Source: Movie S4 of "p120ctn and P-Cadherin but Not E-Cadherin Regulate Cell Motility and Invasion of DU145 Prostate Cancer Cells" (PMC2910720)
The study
The authors use siRNA to deplete p120-catenin (p120ctn), a protein that binds the intracellular part of cadherins at adherens junctions, and other junction proteins in two human epithelial lines, DU145 prostate cancer cells and MCF10A mammary cells. They then examine cell-cell contacts, migration and invasion.

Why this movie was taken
It is the p120ctn siRNA condition for MCF10A cells; a separate movie shows control siRNA. Which of the two p120ctn siRNAs was used is not stated. Cells were reseeded sparsely 6-8 h after transfection, and filming began about 56 h after transfection, at 37°C and 5% CO2. Single panel, phase contrast, greyscale, with no fluorescent marker; a 10× or 20× objective was used. One image every 10 min for about 16 h; the printed clock (h:min:s) runs from 00:00:00 to 16:10:00. Scale bar 50 µm. In the paper, cells in such movies were tracked to measure migration speed.

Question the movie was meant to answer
How do MCF10A cells treated with p120ctn siRNA look, contact one another and move over time?

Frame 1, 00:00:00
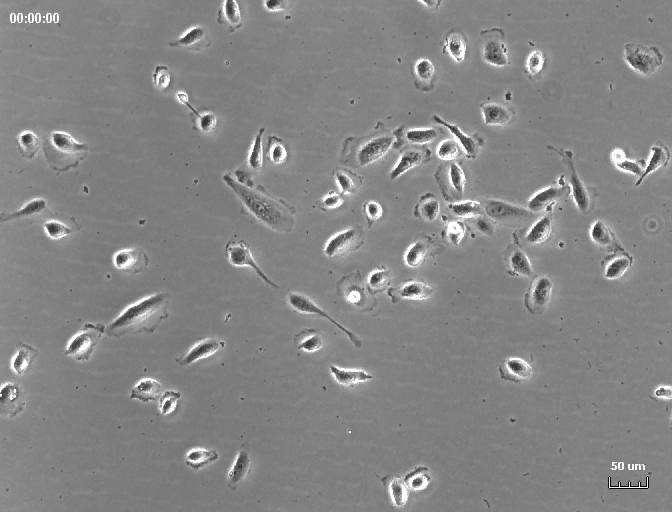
These are MCF10A cells, non-transformed human mammary epithelial cells that normally gather into cohesive islands. Their cadherins bind those of neighbouring cells, while catenins link them to actin. From work in other epithelia, p120ctn binds the cadherin's juxtamembrane region and shields it from endocytosis; without it, surface cadherin usually falls. p120ctn also tunes Rho-family GTPases, so its depletion could alter protrusion and tail retraction as well as adhesion. The movie probes how siRNA-treated cells touch and move, though phase contrast shows neither p120ctn nor cadherin, so knockdown must be taken from the treatment.

About 56 h after transfection, the cells are attached and mostly single or in pairs. Many are polarised, with a thin, ruffled lamella on one side of a thick cell body. A few carry tails tens of micrometres long, probably rears that have not detached, although one frame cannot give direction of travel. Even in the loose central cluster, cells meet mainly at tips and lamellar edges, and most keep separate, halo-bright outlines rather than flattening into a sheet. That fits weak adhesion, but sparse seeding alone could leave cells apart; whether contacts last once made will be more telling. The few very bright, rounded cells could be dividing, dying or poorly attached.

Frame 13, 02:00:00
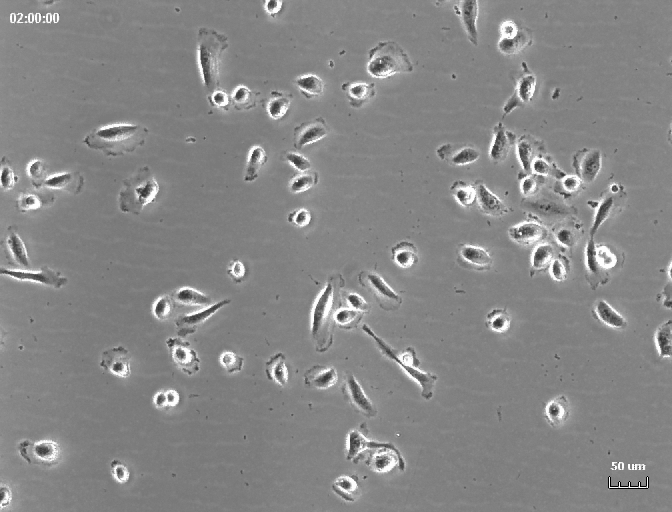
The cells are migrating fast and exchanging neighbours rather than building islands. The large, broad cell at the edge of the central cluster breaks away and ends about 120 µm from where it began, swinging its lamella around as it repolarises. Four cells meet tip to tip at 00:40, but that grouping is gone ten minutes later. The cluster persists only as a loose, reshuffling crowd; its early sideways displacement of about 60 µm is shared by specks on the substrate, so it is not migration. Contacts that do not mature fit cadherins poorly retained at the surface; however, sparse MCF10A cells are motile anyway, so the control must settle it.

In the open area, one cell holds a tail about 100 µm long until 01:20 and has drawn it in by 01:40, suggesting an anchored rear that releases late. Two small cells are also linked by a thin thread from 00:10 to 01:10 and apart by 01:20, so a link can last an hour without becoming a broad contact.

Some bright, rounded cells are dividing: a sphere at 01:40 is a tight doublet now. A doublet at 01:20 draws out by 01:40 into two bodies on a narrow neck, about 110 µm end to end, and they are apart by 01:50.

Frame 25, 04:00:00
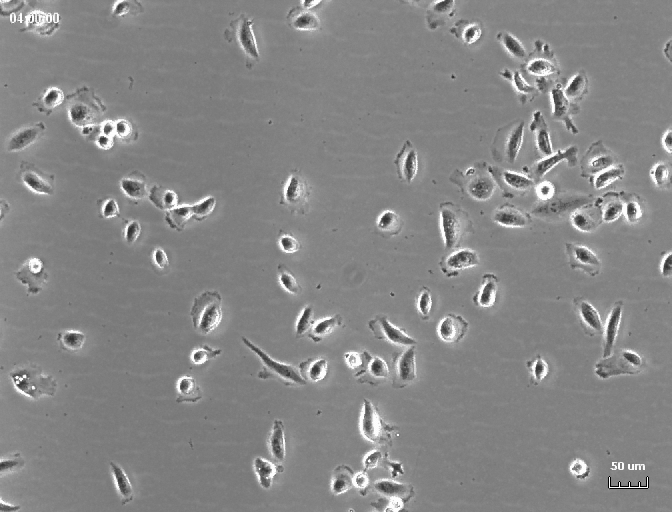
The cells are still dividing and dispersing, and the clearest case is a sister pair in open space. A mitotic sphere at 02:40-03:00 is a doublet by 03:10; its daughters are about 80 µm apart at 03:40 and 130 µm now. The doublet from 02:00 also parted within 20 minutes. Fresh sisters start in contact, so sparse seeding cannot explain their parting; weak cadherin retention could, although strong post-mitotic motility might suffice. Near a broad cell, a spindle rounds into a sphere by 03:30 and has cleaved by 04:00, a normal-looking mitosis; its two daughters sit tightly against a smaller rounded cell that had crawled up, forming a compact trio.

Three or four cells below the main cluster touch at their lamellae from 03:00 to 03:50, then scatter. Within the cluster, one large, flat cell barely moves while neighbours stream around and away from it, so the crowd is no cohesive island. Cells repeatedly stretch into thin spindles, and one keeps a tail from 03:00 to 03:40, consistent with slow rear release, though the 100-µm spindle at 02:00 vanished within 20 minutes, so release is not uniformly slow.

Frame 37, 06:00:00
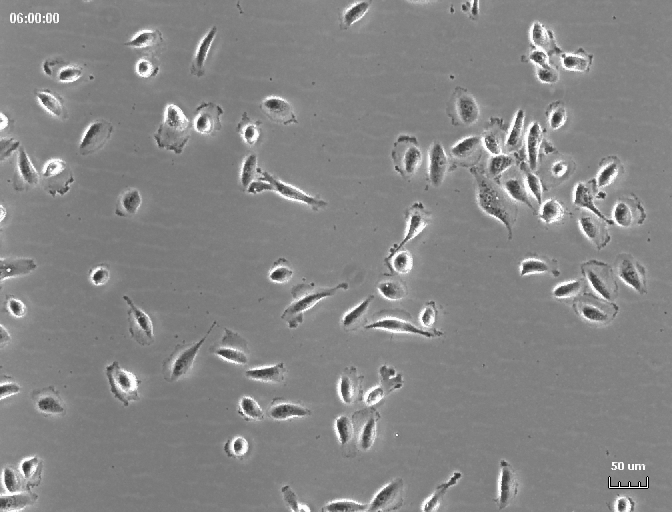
The cells keep making and breaking contacts, and newly divided cells again fail to form an island. The compact trio beside the broad cell has spread and loosened by 04:20, when two members, probably the newly divided sisters, are joined only by a narrow bridge; by 04:40 that bridge is a strand tens of micrometres long, and by 05:00 it is gone. Because the strand joins probable sisters within an hour of cleavage, a late division bridge is likelier than a yielding adhesion, so it says little about contact strength.

Tail dynamics stay mixed. A spindle about 150 µm long at 05:20, possibly two cells end to end, is gone by 05:40. Elsewhere, from 05:40 to now, a tail tip holds its place while the cell body shifts away, good evidence of a rear still anchored to the substrate.

The central crowd persists, but its cells remain separately outlined and keep rearranging. Its large, flat cell, stationary earlier, holds its place to 05:50 and is a bright, rounded cell there at 06:00, probably entering mitosis. The similar, elongated cell nearby is a different one, since both lie side by side from 04:40.

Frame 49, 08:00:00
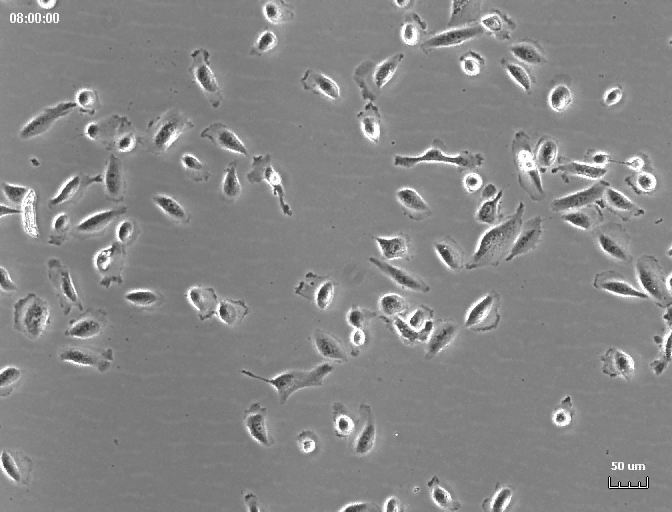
The central crowd is dispersing, while other cells collect into new, equally fluid groups. Its dense core has largely opened by 07:20. The tight foursome above it still holds at 06:20 but has scattered by 06:40, as the group below it loosens. Meanwhile a handful of cells gather left of the old crowd, and from about 07:00 that group shifts and changes shape without merging into a sheet. Touching is therefore common, and what seems limited is contact stability, consistent with poor cadherin retention, though only the control can test that.

The flat cell that rounded at 06:00 divides in place by 06:10, and its two flat daughters stay touching or nearly so until about 07:40, so some sisters do hold together. The other large flat cell shows how freely polarity resets: it stretches to about 120 µm by 06:20, releases its tail within the next ten minutes, broadens, re-extends on a nearly perpendicular axis by 07:30 and settles beside one of those daughters.

By 08:00 two small bright cells are joined by a fine strand some 40 µm long. They probably come from a sphere that cleaved by 07:30, so a late division bridge is likely. The brightest irregular clumps could be dying cells or debris.

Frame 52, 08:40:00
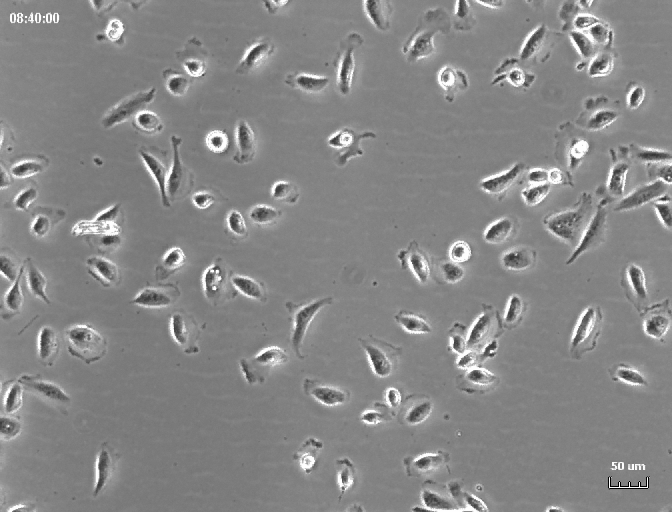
Some contacts now last, so adhesion looks limited rather than absent. The large flat cell and its neighbour, one of the two flat daughters, stay side by side throughout, the first becoming triangular and the second a spindle. An elongated cell and its small, rounded partner also remain together. Speckles on the substrate show the whole field jumped about 80 µm between 08:20 and 08:40, so that shared displacement is not migration.

Neither pair forms a sheet, which still fits poorly retained cadherin, though the control must decide. Elsewhere shape changes remain fast: a spindle over 100 µm long compacts by 08:20, then partly re-extends, and another long-tailed cell shortens its tail between 08:10 and 08:20, so rears can release promptly here.

The fine strand seen at 08:00 is gone by 08:10. A sphere present through 08:20 is probably two daughters by 08:40, one already flattening, while a broad, spread cell has apparently rounded up, probably for mitosis.

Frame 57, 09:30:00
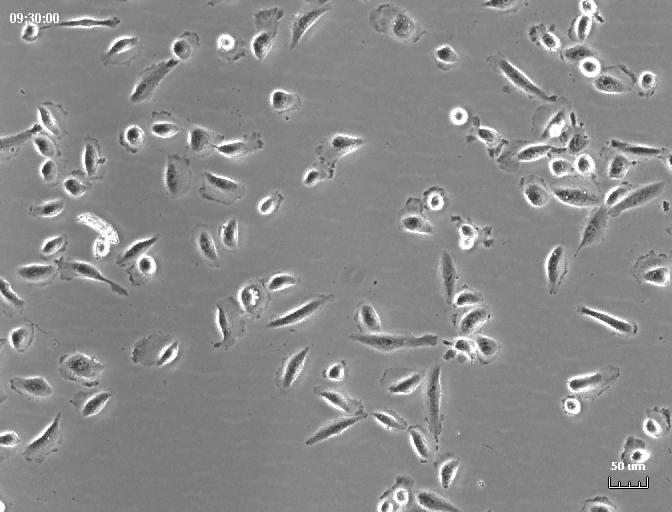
The cells make longer-lasting contacts here but remain a loose, moving crowd. In the open area, a sphere becomes a doublet by 09:00; its probable daughters spread and are still touching at 09:30, about 45 µm apart centre to centre. The large flat cell narrows into a spindle yet stays beside the two elongated cells around it. Those two are the daughters of the flat cell that rounded at 06:00, and at 09:30 their tips still meet or nearly so, more than three hours after they divided. Limited cadherin function could allow such contacts without compacting cells into an island, but only the control can test that.

Just above, a cell crawls out of the crowd behind a broad lamella, its thin tail still held at 09:10. By 09:20 the tail is gone and the body has compacted, as expected when an anchored rear finally releases under tension.

Another sphere, beside a flatter cell at 08:40, becomes a doublet by 09:10, and its two daughters remain pressed together at 09:20. Mitotic rounding and cleavage therefore run normally, as far as shape can show.

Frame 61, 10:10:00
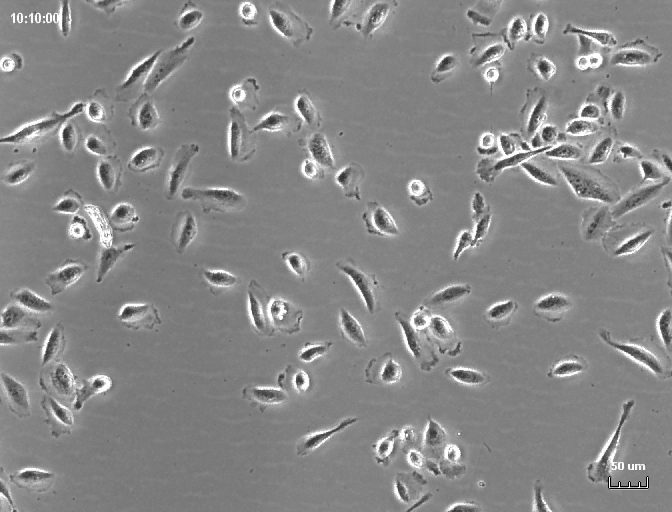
The cells keep a mix of lasting and fleeting contacts. In the densest crowd, a large, flat cell broadens again while staying beside its elongated neighbour, and a loose file of small cells at a long spindle's tip also persists, yet neither compacts. In the open area, the sisters of the 09:00 division stay attached, but only by a contact that has narrowed to a thin link by 10:10. Elsewhere, overlapping cells come apart within ten or twenty minutes. This still looks like adhesion that forms but seldom consolidates, as reduced surface cadherin might cause, although between sisters a thin link could equally be a division bridge.

Shape cycles are fast. One broad cell stretches to about 100 µm by 09:40, rounds into a compact oval by 10:00, then re-extends along another axis. Another holds its tail tip nearly in place from 09:40 to 10:00 and has drawn it in by 10:10: anchored, then released, probably by actomyosin contraction.

Near the crowd, a sphere cleaves by 09:40, and its daughters stay tight at 09:50 before moving apart. A second sphere becomes a doublet only at 10:00, and its daughters still touch.

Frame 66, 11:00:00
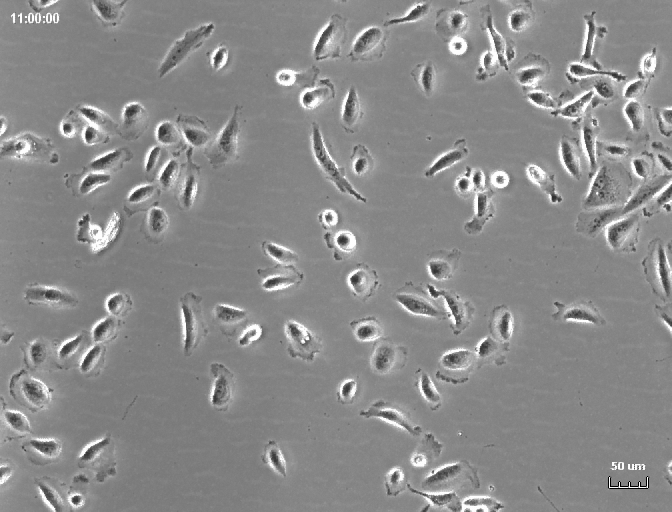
The cells are gathering through migration while other contacts break, so adhesion still forms without consolidating. In the sparse area beside the old crowd, about eight scattered cells drift into a loose group by 11:00, touching at lamellae and tips but still separately outlined. In contrast, a chain of spindle-shaped and rounded cells joined end to end at 10:50 has partly come apart ten minutes later. The large flat cell, now triangular, keeps its neighbours, so contact lifetimes vary widely.

Rear release varies too. A fan-shaped cell at the new group's edge holds its tail tip nearly fixed from 10:20 to 11:00, its broad lamella facing the other way, and scarcely advances: its anchored rear probably balances the pull of the front. It is one of the 09:00 sisters, and it keeps a thin link to the other until 10:40, lost by 10:50, so that pair stayed joined for some 100 minutes. A tailed cell in the chain appears to compact within ten minutes.

A cell rounds at 10:30, elongates by 10:50 and has probably become two flattened daughters by 11:00, still side by side, so sisters do not always part at once.

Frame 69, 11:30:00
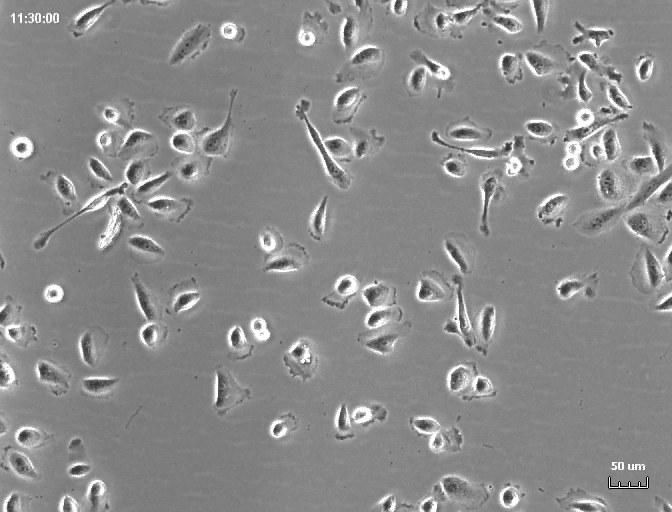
The cells are proliferating vigorously while their contacts stay loose, so whatever the siRNA changes, division continues. In the right-hand crowd, an elongated cell becomes oval by 11:10, a sphere by 11:20 and a doublet by 11:30. At least two other spheres also cleave, and their daughters are still touching. A spread cell at the left edge rounds up between 11:10 and 11:20, and a nearby spindle follows by 11:30, probably both for mitosis. Rounding temporarily removes such cells from migration.

The large flat cell draws in its broad lamella and becomes a compact oval, leaving less contact with its spindle-shaped neighbour: even this lasting association yields to a shape change.

In the left group, one cell stretches from about 90 to 130 µm in ten minutes as its outer end advances, while its neighbours rearrange without forming a sheet. The fan-shaped cell still holds its tail tip, now for over an hour, and its body edges away as the tail thins, strengthening the anchored-rear reading.

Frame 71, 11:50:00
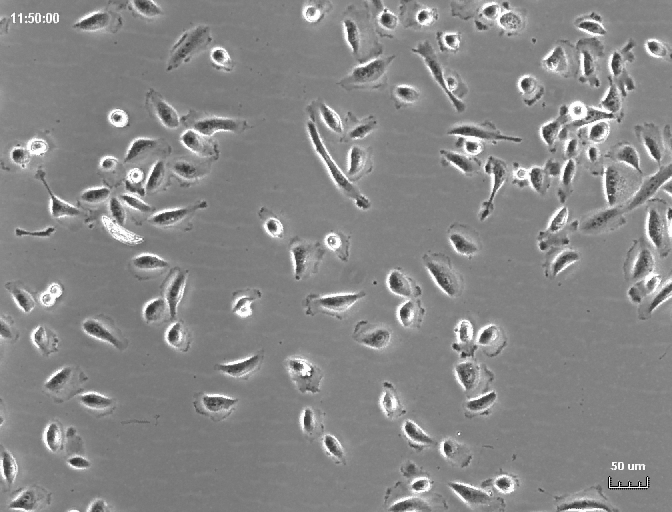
The cells pull hard enough on their own anchored ends that one appears to tear. In the left group, the roughly 130-µm cell is gone by 11:40: a bright, rounded body, probably the recoiled cell, lies among its neighbours, while a small piece with no visible nucleus remains where the outer end was. By 11:50 that piece has lengthened to about 50 µm, so it is probably a detached fragment with its own working actin cytoskeleton. Firm substrate anchorage plus strong contraction could sever a thin stalk. The fan-shaped cell ends differently: its tail, held for over an hour, releases within ten minutes by 11:40, and the body then elongates along another axis.

The two cells that rounded at the left were indeed mitotic. The first is a doublet by 11:40, the second by 11:50, each some 20-30 minutes after rounding. The first pair still touches, one daughter already flattening. The group remains loose.

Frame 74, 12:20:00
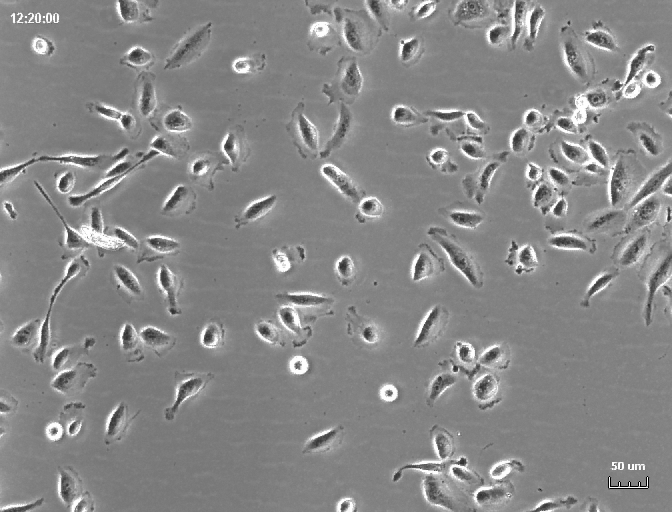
The cells shift quickly between rounded and stretched states, and newly divided sisters are drawn out on strands. The left-edge doublet from 11:50 flattens into two lobes with a narrow waist by 12:00 and spans at least 140 µm by 12:20, two bodies joined by a thin strand. The second doublet of 11:50, below it, does the same, reaching about 130 µm. Both are probably sisters crawling apart on a late division bridge, although a yielding contact could look alike. A third sphere, in the group, divides by 12:00; its daughters have flattened by 12:20 and still touch.

Within the group, a bright rounded cell respreads into a spindle over 100 µm long that meets a neighbour at its tip. It may be the recoiled cell; the refractile, striped body nearby never respreads and is more likely debris. The detached fragment compacts by 12:00, then shifts about 30 µm by 12:20 while changing shape, on a substrate that does not move, so without a visible nucleus it probably still crawls.

Rear release remains variable: one tail holds its tip and roughly doubles in length, whereas a cell about 110 µm long shortens by almost half between 12:10 and 12:20.

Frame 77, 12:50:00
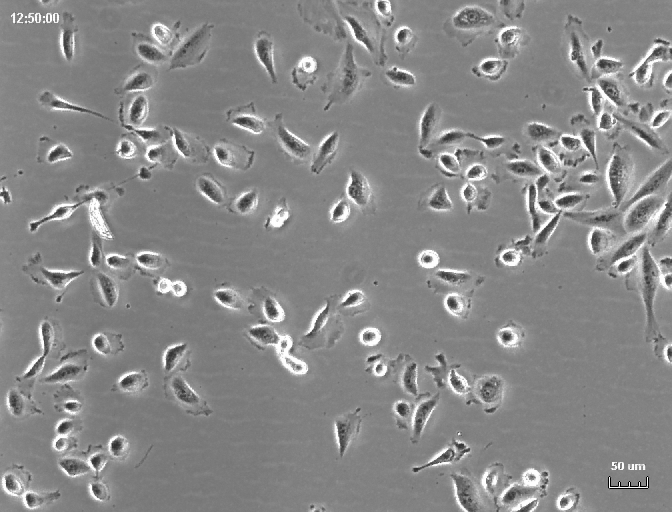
The cells pull their thin tethers to breaking point, so traction outruns whatever holds these links. The probable sisters at the left edge lengthen their strand from about 140 µm at 12:20 to roughly 170 µm, beaded, by 12:40; by 12:50 it is gone and the sister still in view has compacted. The second pair below them reaches about the same length, with a knot on its thread at 12:30, and has also parted by 12:50. The third pair, divided at 12:00, is drawn out end to end by 12:30. That three sets of newly divided cells do this favours late division bridges over chance contacts.

In the left group, a spindle-shaped cell moves its body away from a nearly fixed tail tip, drawing out a thread about 180 µm long by 12:40. By 12:50 a dark knot sits on that thread, nearer the body than the old tip, probably a recoiling tail end or a severed piece.

Other cells divide. One with a tail rounds into a sphere by 12:30 and is a doublet by 12:50, so entering mitosis dismantles its rear adhesion quickly. Another doublet, formed by 12:30, still touches 20 minutes later. The right-hand crowd stays dense but is not a smooth sheet.

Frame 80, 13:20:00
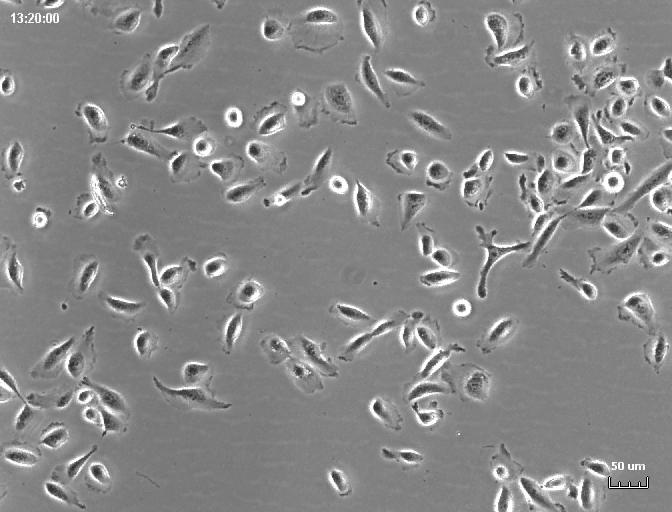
The cells are dividing, and several sister pairs now stay in contact as they spread, so new contacts can persist for at least 10-20 minutes here. One sphere is a doublet by 13:00, and its probable daughters are spindles joined end to end by 13:20. Another cleaves by 13:10, leaving its daughters touching. Rapid respreading can instead pull sisters into polarity: from the 12:50 doublet near the left group, one probable daughter has a fan-shaped lamella and a stalk about 70 µm long by 13:10.

Other contacts still yield. Beside the right-hand crowd, a branched cell touches a flat neighbour at 13:00-13:10, but by 13:20 they are tens of micrometres apart. Its three long arms suggest competing fronts or slow retraction, not specifically p120ctn loss.

At the left, the pair that divided at 12:00 parts by 13:00, after stretching to about 160 µm. One sister draws her half of the thread in by 13:10 and compacts, while the other keeps a tail whose tip stays fixed to 13:20, so the same bridge leaves one released and one anchored end. The earlier dark knot was probably a severed piece: it separates, compacts and turns bubbly, perhaps degenerating.

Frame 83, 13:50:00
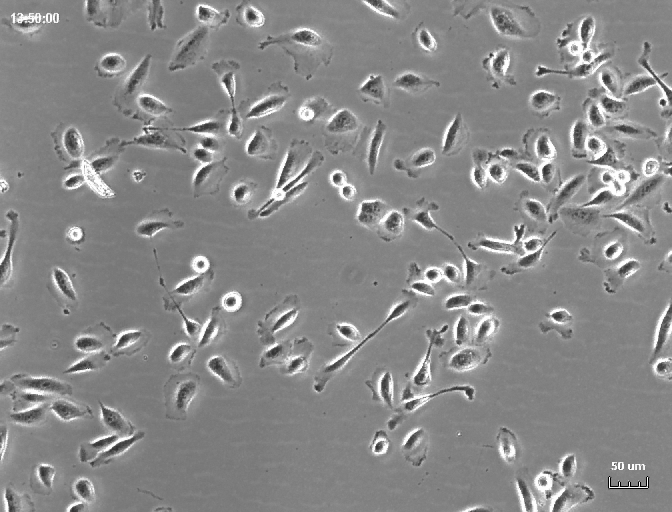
The cells pull against links that outlast the contact itself, and the clear cases are newly divided sisters. The sisters joined end to end at 13:20 stay connected for the full 30 minutes, but by 13:50 they span about 170 µm with a narrow neck between two bodies. Another sphere cleaves by 13:30, and its probable daughters are already polarised in opposite directions on a thin strand by 13:50.

In the left group, the fan-shaped cell and its partner, probably the two daughters of the 12:50 doublet, stretch a shared strand by 13:30. It has parted by 13:40: the fan-shaped cell compacts and crawls off, while its partner's thread lengthens to over 100 µm by 13:50, a knot on it staying nearly fixed, as expected of substrate anchorage. With probable sisters at both ends in each case, late midbody bridges are likelier than cadherin contacts yielding to traction, though neither is labelled.

At least three other spheres cleave, and two resulting pairs flatten while touching or nearly so. The branched cell draws in its arms between 13:30 and 13:40, so they were not permanently stuck.

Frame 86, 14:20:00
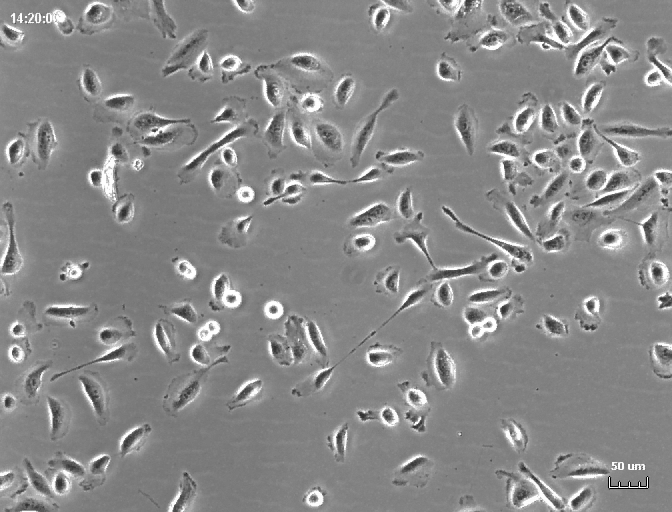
The cells now give the clearest case for a late division bridge. The sisters joined end to end at 13:20 remain linked while they crawl apart, from about 160 to 220 µm tip to tip; their neck is already a thread by 14:00, and by 14:20 it carries a knot almost midway between the bodies. That is where a midbody should lie, so delayed abscission now seems more likely than a yielding cadherin contact, though no label confirms it. Such threads are thus poor evidence of adhesion strength. A second pair, rounded at 13:50, are also spindles drawn out end to end by 14:20.

The knotted tail in the left group shortens by 14:00 and is gone by 14:20, its cell compacting.

Nearby, a spread cell rounds up by 14:00 and is a doublet by 14:20, a normal-looking mitotic course, while one sphere stays uncleaved for 30 minutes. Another bright sphere at the left sprouts irregular lobes by 14:20 and is probably dying. No island forms.

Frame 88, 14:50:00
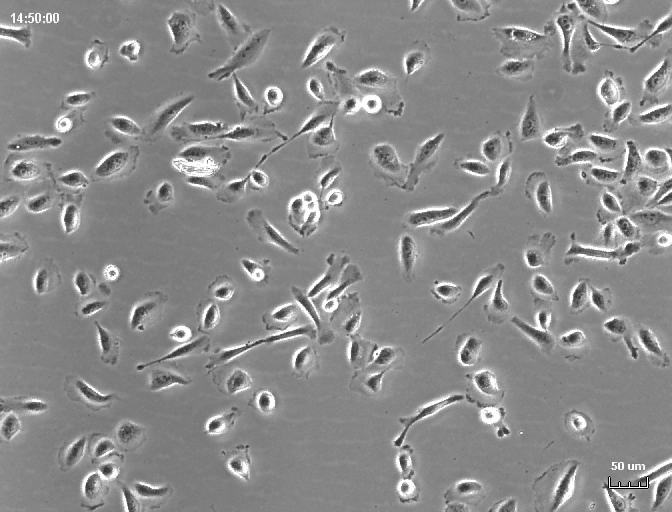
The sisters that had stayed tethered for over an hour finally separate. Their thread fades beside its knot by 14:30 and is visibly broken there by 14:50, where abscission next to a midbody would occur, although mechanical rupture, or a strand too fine to see, remains possible. One sister keeps the knot and her half: allowing for a whole-field jump of about 80 µm, its tip stays put while her body moves on, stretching her to about 150 µm by 14:50. The remnant has therefore become, or was already, a substrate-anchored tail. The other draws hers in and probably now touches two neighbours.

Near the left group, what looked like one spindle at 14:20 thins in the middle and becomes two bodies on a knotted thread, about 175 µm overall, probably another late-separating pair.

Two spheres cleave by 14:30, and flattened cells crowd there by 14:50 without merging into a sheet. The lobed cell has shrunk to a small granular ball, strengthening the reading of cell death.

